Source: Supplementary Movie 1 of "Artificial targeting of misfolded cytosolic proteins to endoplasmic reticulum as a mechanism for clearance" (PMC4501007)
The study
The authors ask how mammalian cells handle misfolded cytosolic proteins, and whether the endoplasmic reticulum (ER) is involved. One test protein is NAT1 R64W, a naturally occurring, structurally compromised variant of the human cytosolic enzyme arylamine N-acetyltransferase 1.

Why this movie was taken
Cultured human 293T cells transiently expressing EGFP-NAT1 R64W and the ER marker mCherry-Sec61β were treated for 6 h with 2 µM MG132, a proteasome inhibitor. The medium was then exchanged for fresh medium without MG132 and with 30 µg/mL cycloheximide, which blocks new protein synthesis. Live cells were imaged by spinning disk confocal microscopy. Only the EGFP channel is shown, in greyscale, as a maximum intensity projection; brightness reports EGFP-NAT1 R64W, and the ER marker is not displayed. Single panel, one frame every 5 min, 81 frames; no clock or scale bar is visible in the frames supplied. The exact delay between medium exchange and the first frame is not stated.

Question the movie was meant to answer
After the proteasome inhibitor is removed and protein synthesis is blocked, what happens over time to the amount and distribution of EGFP-NAT1 R64W in the cells?

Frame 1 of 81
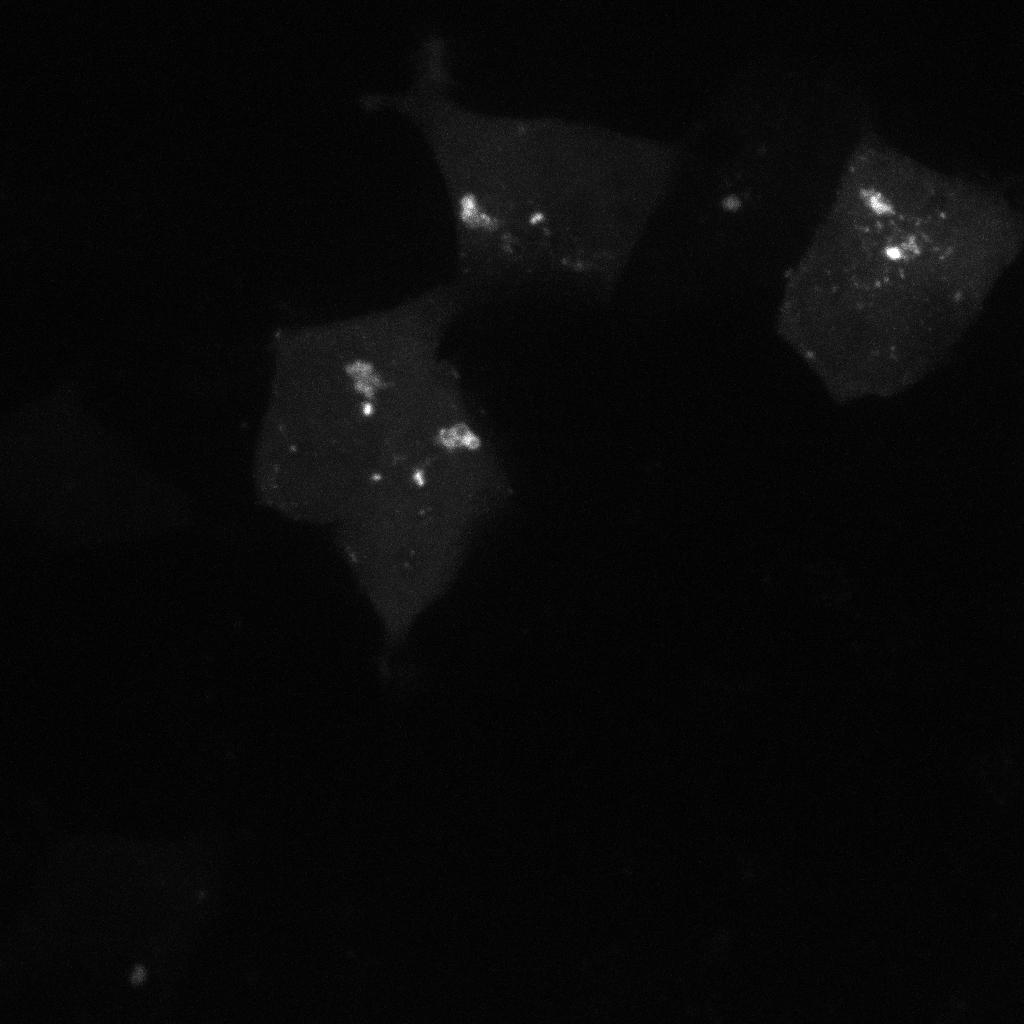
These 293T cells are holding a backlog of misfolded protein left by six hours without proteasome activity. NAT1 R64W is a cytosolic enzyme whose substitution compromises its fold. Normally chaperones bind such a protein and either refold it or pass it on for ubiquitination and proteasomal degradation. When MG132 blocks that last step, mammalian cells typically gather the surplus into inclusions, often carried along microtubules toward the centrosome as an aggresome.

The frame shows two pools of EGFP-NAT1 R64W: a dim one spread through each cell body, probably soluble or finely dispersed protein, and a concentrated one in inclusions. The larger inclusions are lobed clusters, as if built from smaller particles, and sit near more compact, intense foci. The right-hand cell also has many small puncta scattered around its main deposits, so consolidation may be less complete there. Neighbouring cells are barely visible, as expected from uneven transient expression.

MG132 is reversible, so proteasomes should be regaining activity, while cycloheximide stops resupply. Any fall in total signal should therefore mainly reflect removal, allowing for bleaching and focus. The test is whether the inclusions are a dead end or a store the cell can draw down, and which pool shrinks first. With the ER marker not displayed, this channel cannot show whether the deposits touch the ER.

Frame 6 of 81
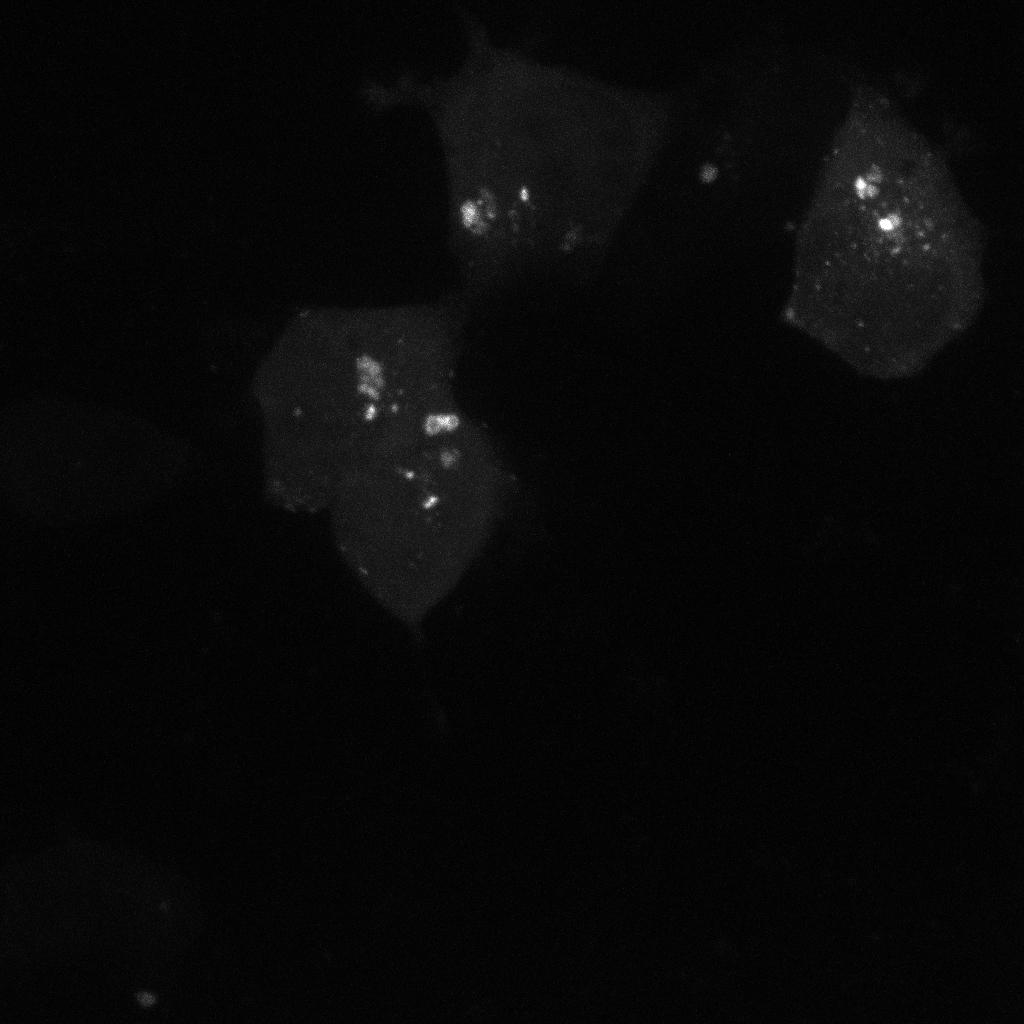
In the first 25 minutes the cells mostly rearrange their stored NAT1 R64W, with no clear clearance yet. Every major inclusion persists, and the diffuse pool is at most slightly dimmer, a difference too small to separate from bleaching or focus. If proteasomes are recovering as MG132 washes out, their work has not yet made a visible dent in the backlog.

The lobed deposits are changing internally. In the lower of the two adjoining cells, a dimmer lobe moves away from the main cluster and now lies apart from it. The topmost cell's cluster has opened into a bright core with fainter particles beside it, and the right-hand cell's upper deposit now shows distinct lobes. This supports the earlier idea that these are loosely joined particles rather than one solid mass. Loosening could be an early step in disaggregation, but cytoskeletal pulling or rotation of a cluster in projection could look similar. The compact foci shift and turn but stay intense, so they are probably denser or more stable.

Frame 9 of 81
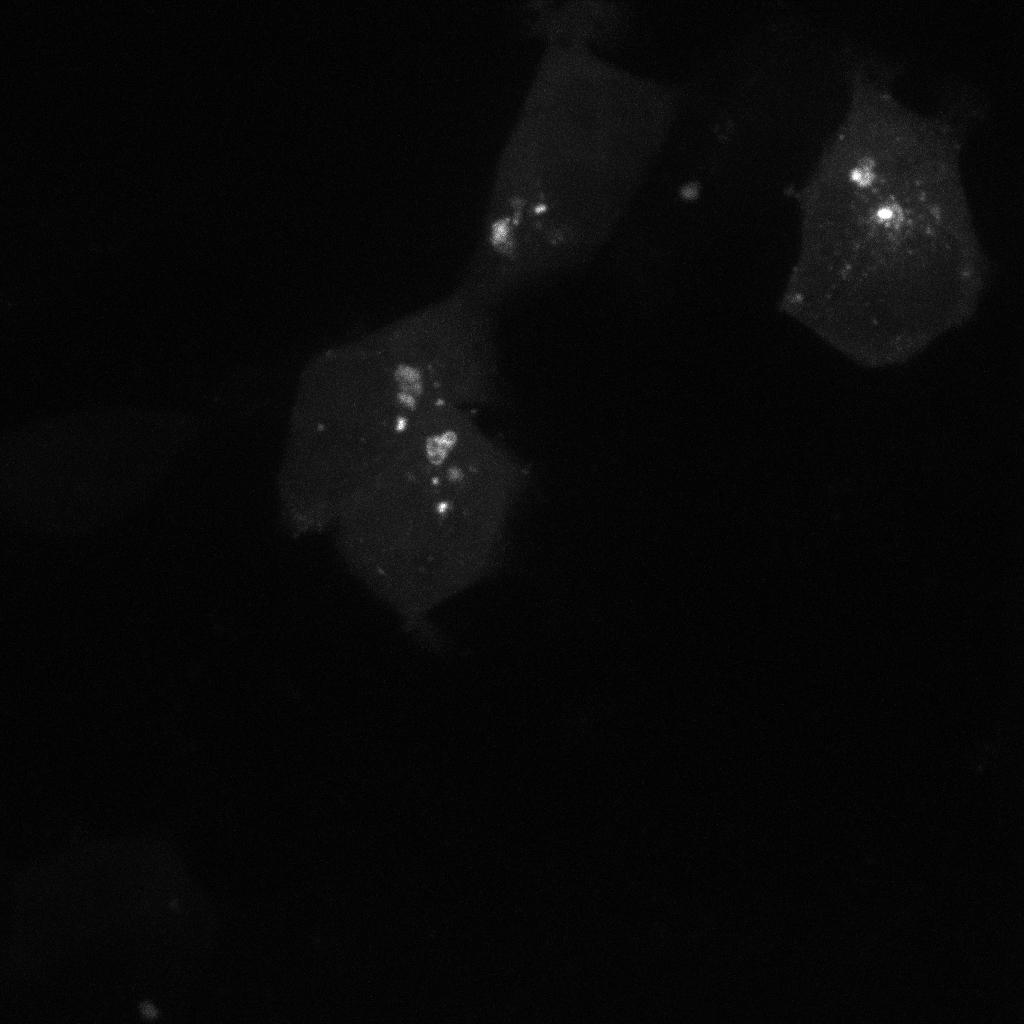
The cells are still moving their stored NAT1 R64W around more than removing it, 40 minutes into the movie. All the major deposits remain, and the diffuse pool shows no clear further loss.

In the topmost cell, the dim particle group that lay apart from the main inclusion now sits closer to the compact focus and is fainter. The cell also narrows as one side pulls in, so cytoskeletal forces or crowding may be bringing its deposits together. In the right-hand cell, fine particles now surround the brightest focus like a halo. They may be arriving along microtubules or coming loose from it, and 5-minute sampling cannot tell which.

The lower adjoining cell's two-lobed inclusion turns and shows brighter rims around dimmer centres. NAT1 R64W may therefore be concentrated in a shell or a ring of particles. Its detached lobe stays separate without visibly dispersing, so the earlier loosening is not yet evidence of dissolution.

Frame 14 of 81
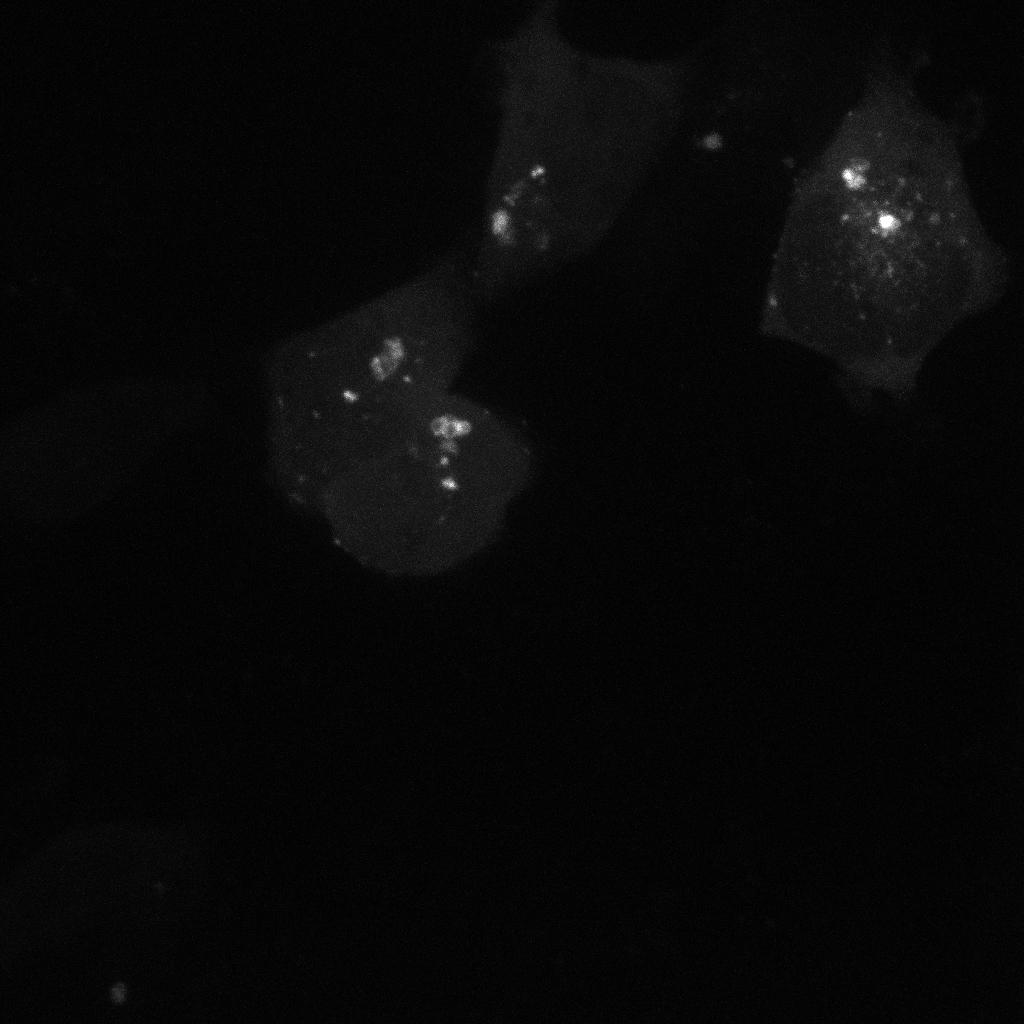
Sixty-five minutes into the movie, the topmost cell gives the first hint that its NAT1 R64W backlog is shrinking: its concentrated signal is nearly 30% below the starting level. The other cells' major inclusions stay bright. The diffuse pool is about a tenth lower in all four cells, a drop that bleaching or cell spreading could explain.

In the lower adjoining cell, the detached lobe now lies against the underside of the main cluster, in line with the compact foci. Its earlier separation therefore looks more like reversible movement than a first step of dissolution. This cell also abruptly withdraws its tail and rounds at that end, yet the cluster keeps its lobed, bright-rimmed form, so it holds together while the cell changes shape. In the upper adjoining cell, the compact focus stays beside the cluster and then moves away within about five minutes, which shows the two are not firmly joined. Motor-driven transport or cell deformation could do this.

In the right-hand cell, about a quarter more puncta appear, spreading more widely below the brightest focus. With synthesis blocked, they probably come from existing protein, either shed from deposits or gathered from the dispersed pool, although a focus shift could also reveal them. The focus itself loses no total signal, so shedding remains unproven.

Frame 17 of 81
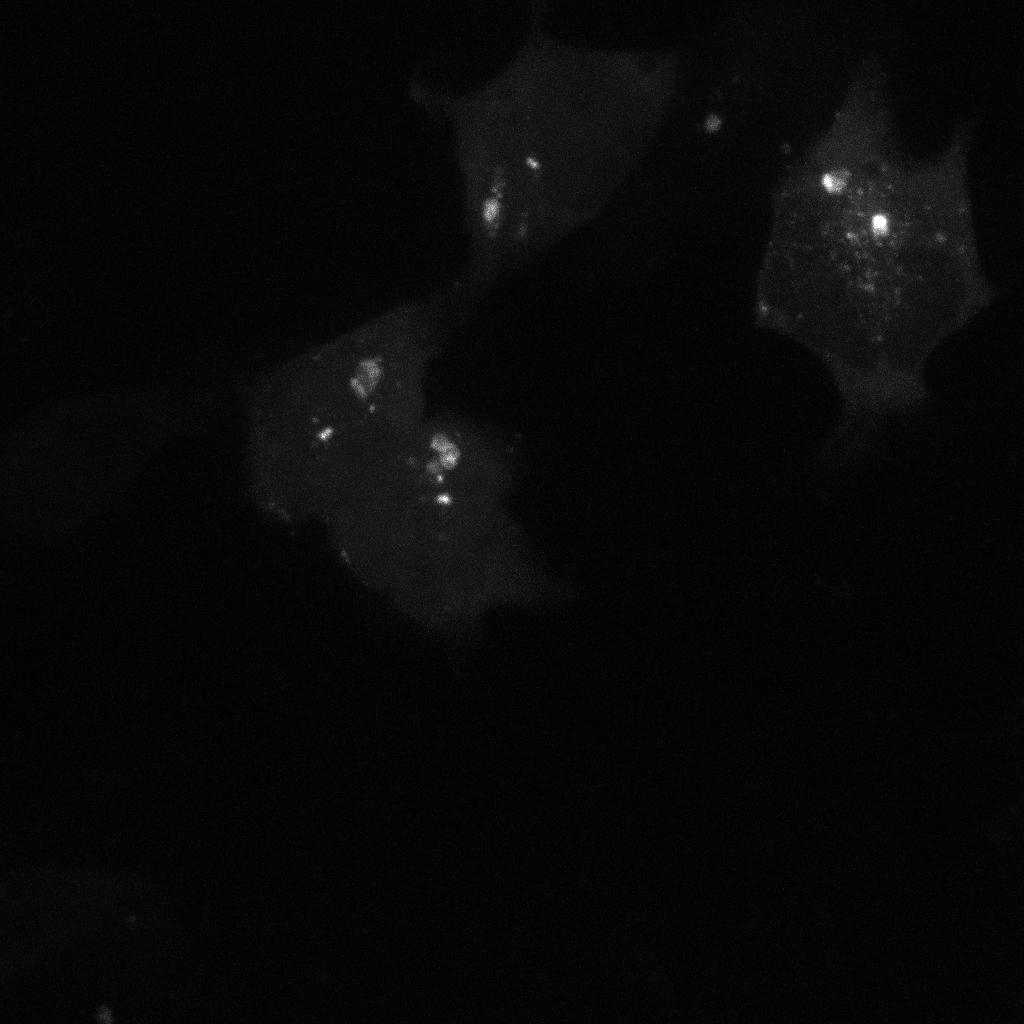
Eighty minutes in, the cells are reshaping themselves while their NAT1 R64W stores diverge. The topmost cell's concentrated pool is now about a third below its starting level, and the upper adjoining cell's about a quarter, while the lower and right-hand cells keep nearly all of theirs. The diffuse pool has slipped by about 15% in those last three cells but by only about 7% in the topmost. Bleaching should act on all of them, so some of the difference probably reflects degradation, cell spreading or both.

The lower adjoining cell, rounded earlier, spreads again and pushes out a broad protrusion on its free side. Its rounding was therefore a reversible shape change, so the retained inclusions are not explained by a dying cell. Its cluster turns about a quarter-turn with the dimmer lobe still alongside, and so moves largely as a unit.

The compact foci behave more independently. In the topmost cell, a chain of particles reaches the focus, then the focus parts from it within about five minutes while the chain stays with the larger inclusion. In the upper adjoining cell, the gap between focus and cluster keeps widening. Motors or cell spreading could pull them apart.

In the right-hand cell, the upper deposit looks more compact, which may be early consolidation, but its field of puncta as a whole does not shrink.

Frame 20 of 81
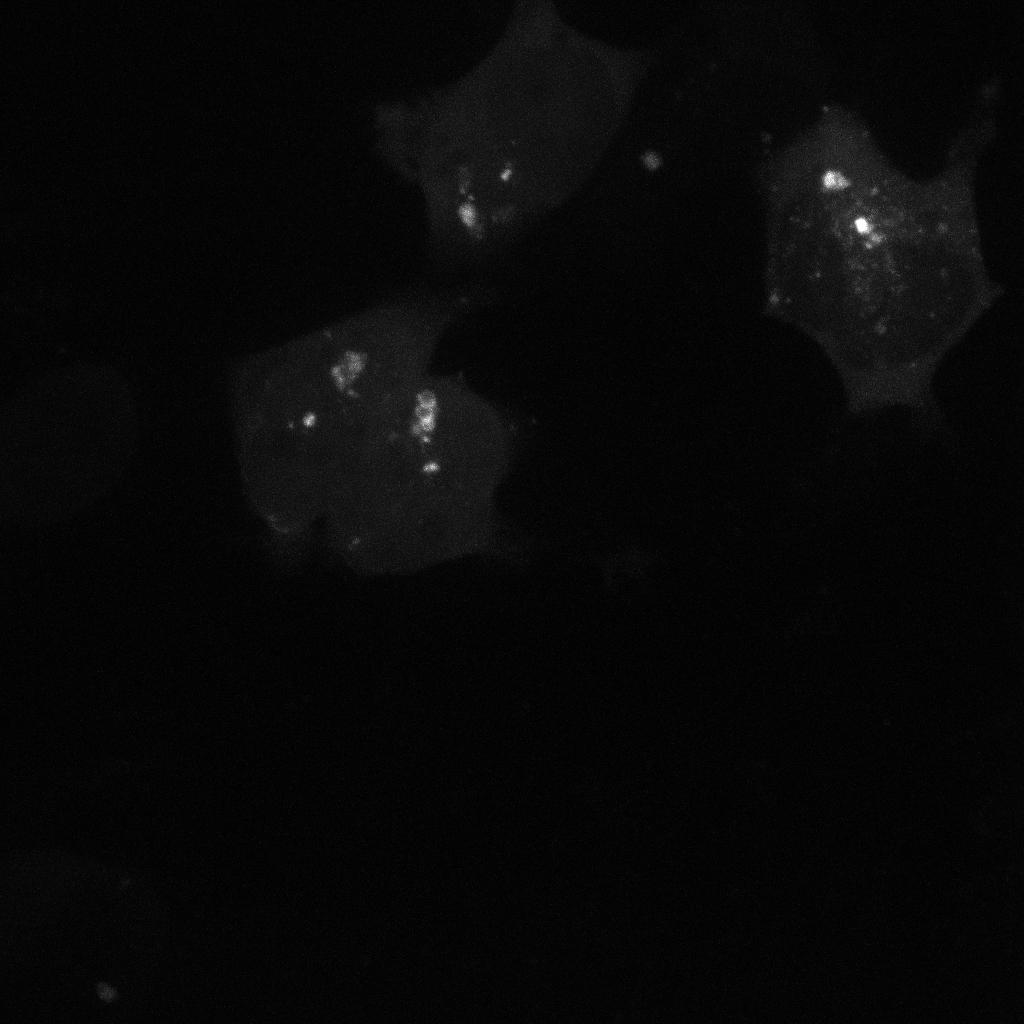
Ninety-five minutes in, two cells are losing stored NAT1 R64W while all four keep changing shape. The topmost cell's concentrated pool is now about 45% below the start, and the upper adjoining cell's about 30% below. Progressive dimming over many frames fits recovering proteasomes better than a brief focus shift. The lower and right-hand cells have lost little, and the diffuse pool is 13–19% lower except in the topmost cell, where it has barely changed.

The lower adjoining cell withdraws its new protrusion within about five minutes and rounds up, later putting out only a thin, faint process. Its cluster and compact focus shift with the cell body while staying roughly the same distance apart, so cell contraction probably explains much of their displacement. The cluster also rearranges from a compact group into a column of lobes, still with bright rims around dimmer centres, which suggests flexible joints between particles rather than dissolution.

In the upper adjoining cell, the gap between focus and cluster has stopped widening, so the two were not steadily drifting apart. In the right-hand cell, small bright particles appear beside the brightest focus and may be docking or separating. Its scattered puncta vary between frames without falling overall.

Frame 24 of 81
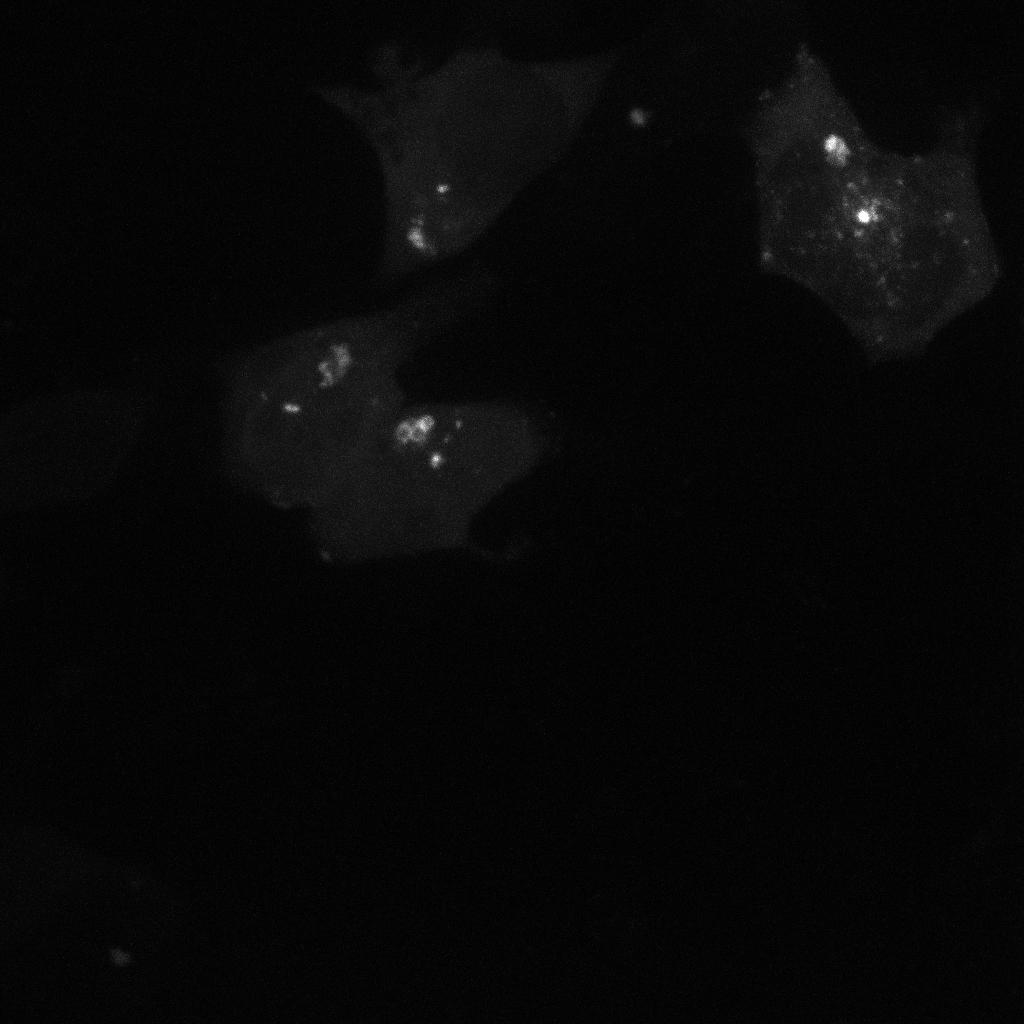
Nearly two hours in, the drawdown of NAT1 R64W spreads to the paired cells. Over these 20 minutes the upper adjoining cell's concentrated pool falls by about a quarter and the lower one's by about an eighth, while the topmost cell's holds steady at just over half its starting level. Its particle chain shortens and the dim patch beside its inclusion is fainter, but that may be compaction or focus, since its total does not fall. Clearance there therefore seems to pause rather than run at a fixed rate. Recovering proteasomes, perhaps helped by disaggregating chaperones, could be removing the material.

In the lower adjoining cell, which spreads again, the column of lobes swings and folds back into a compact group with clear ring-like profiles, supporting flexible joints between hollow-looking units. A particle between cluster and focus appears to rejoin the cluster, then small particles lie apart on its other side. The compact focus is bright again, so its earlier dimming was not lasting loss.

The right-hand cell withdraws its lower process, and its deposits move apart without losing signal. Puncta persist around the still-intense focus, perhaps a microtubule convergence point. The diffuse pool changes little in this interval.

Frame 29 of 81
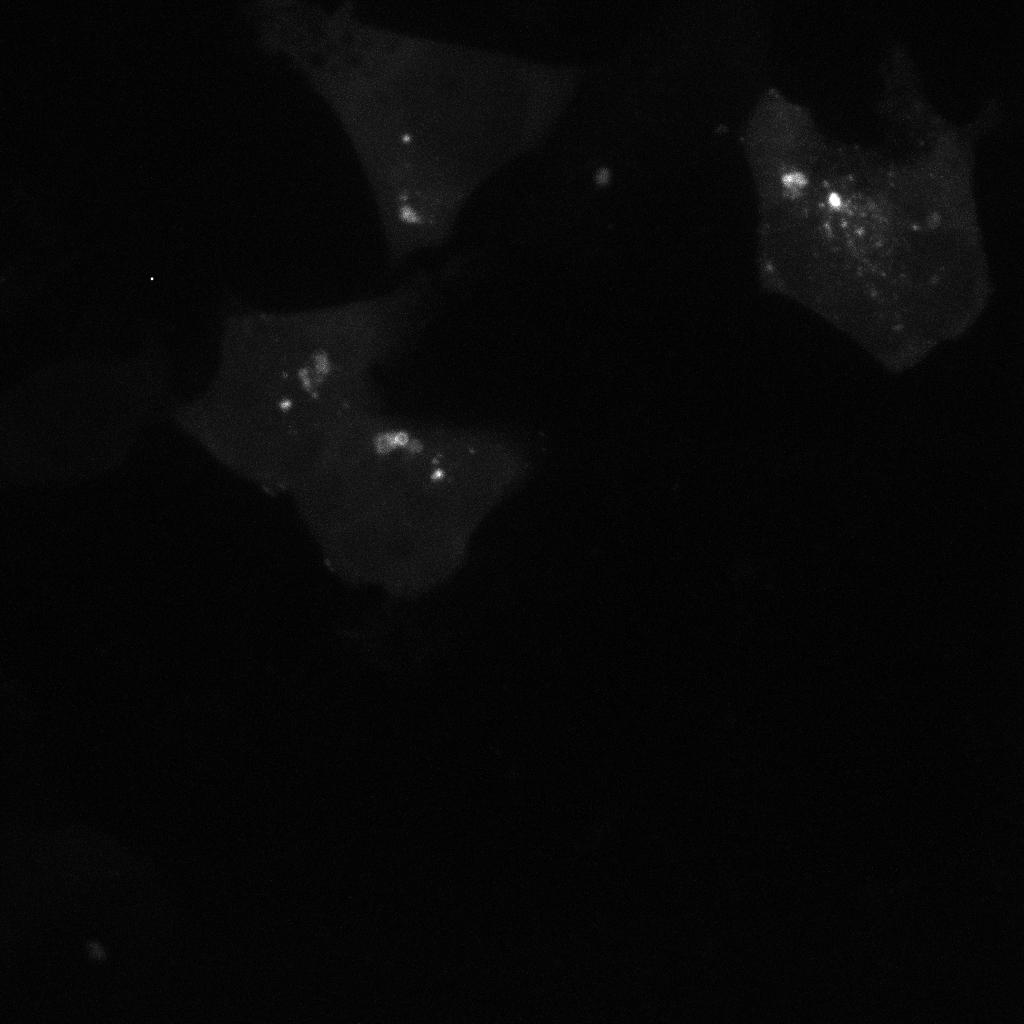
At 140 minutes the cells have drawn their NAT1 R64W backlog down unequally, and the deposits keep moving relative to one another without merging. The topmost cell holds slightly less than half its original concentrated pool, the upper adjoining cell about half and the lower about two-thirds, while the right-hand cell, which began with roughly twice as much, keeps nearly all of it. The diffuse pool has fallen by 15–25% in the last three but only slightly in the topmost.

In the upper adjoining cell the focus moves back toward the cluster, whereas in the lower and topmost cells the gap widens. Cell deformation or motor transport could do either.

In the lower cell, a small particle appears near the tip as the cell extends a process, then one lies closer in as the process retracts. If it is the same particle, this is movement out and back, not steady delivery to an aggregate. The ringed units unfold into a row, leaving a dimmer lobe on the focus side.

In the right-hand cell the bright focus nears the upper deposit and ends at the edge of the puncta field, weakening my suggestion that it marks a microtubule convergence point.

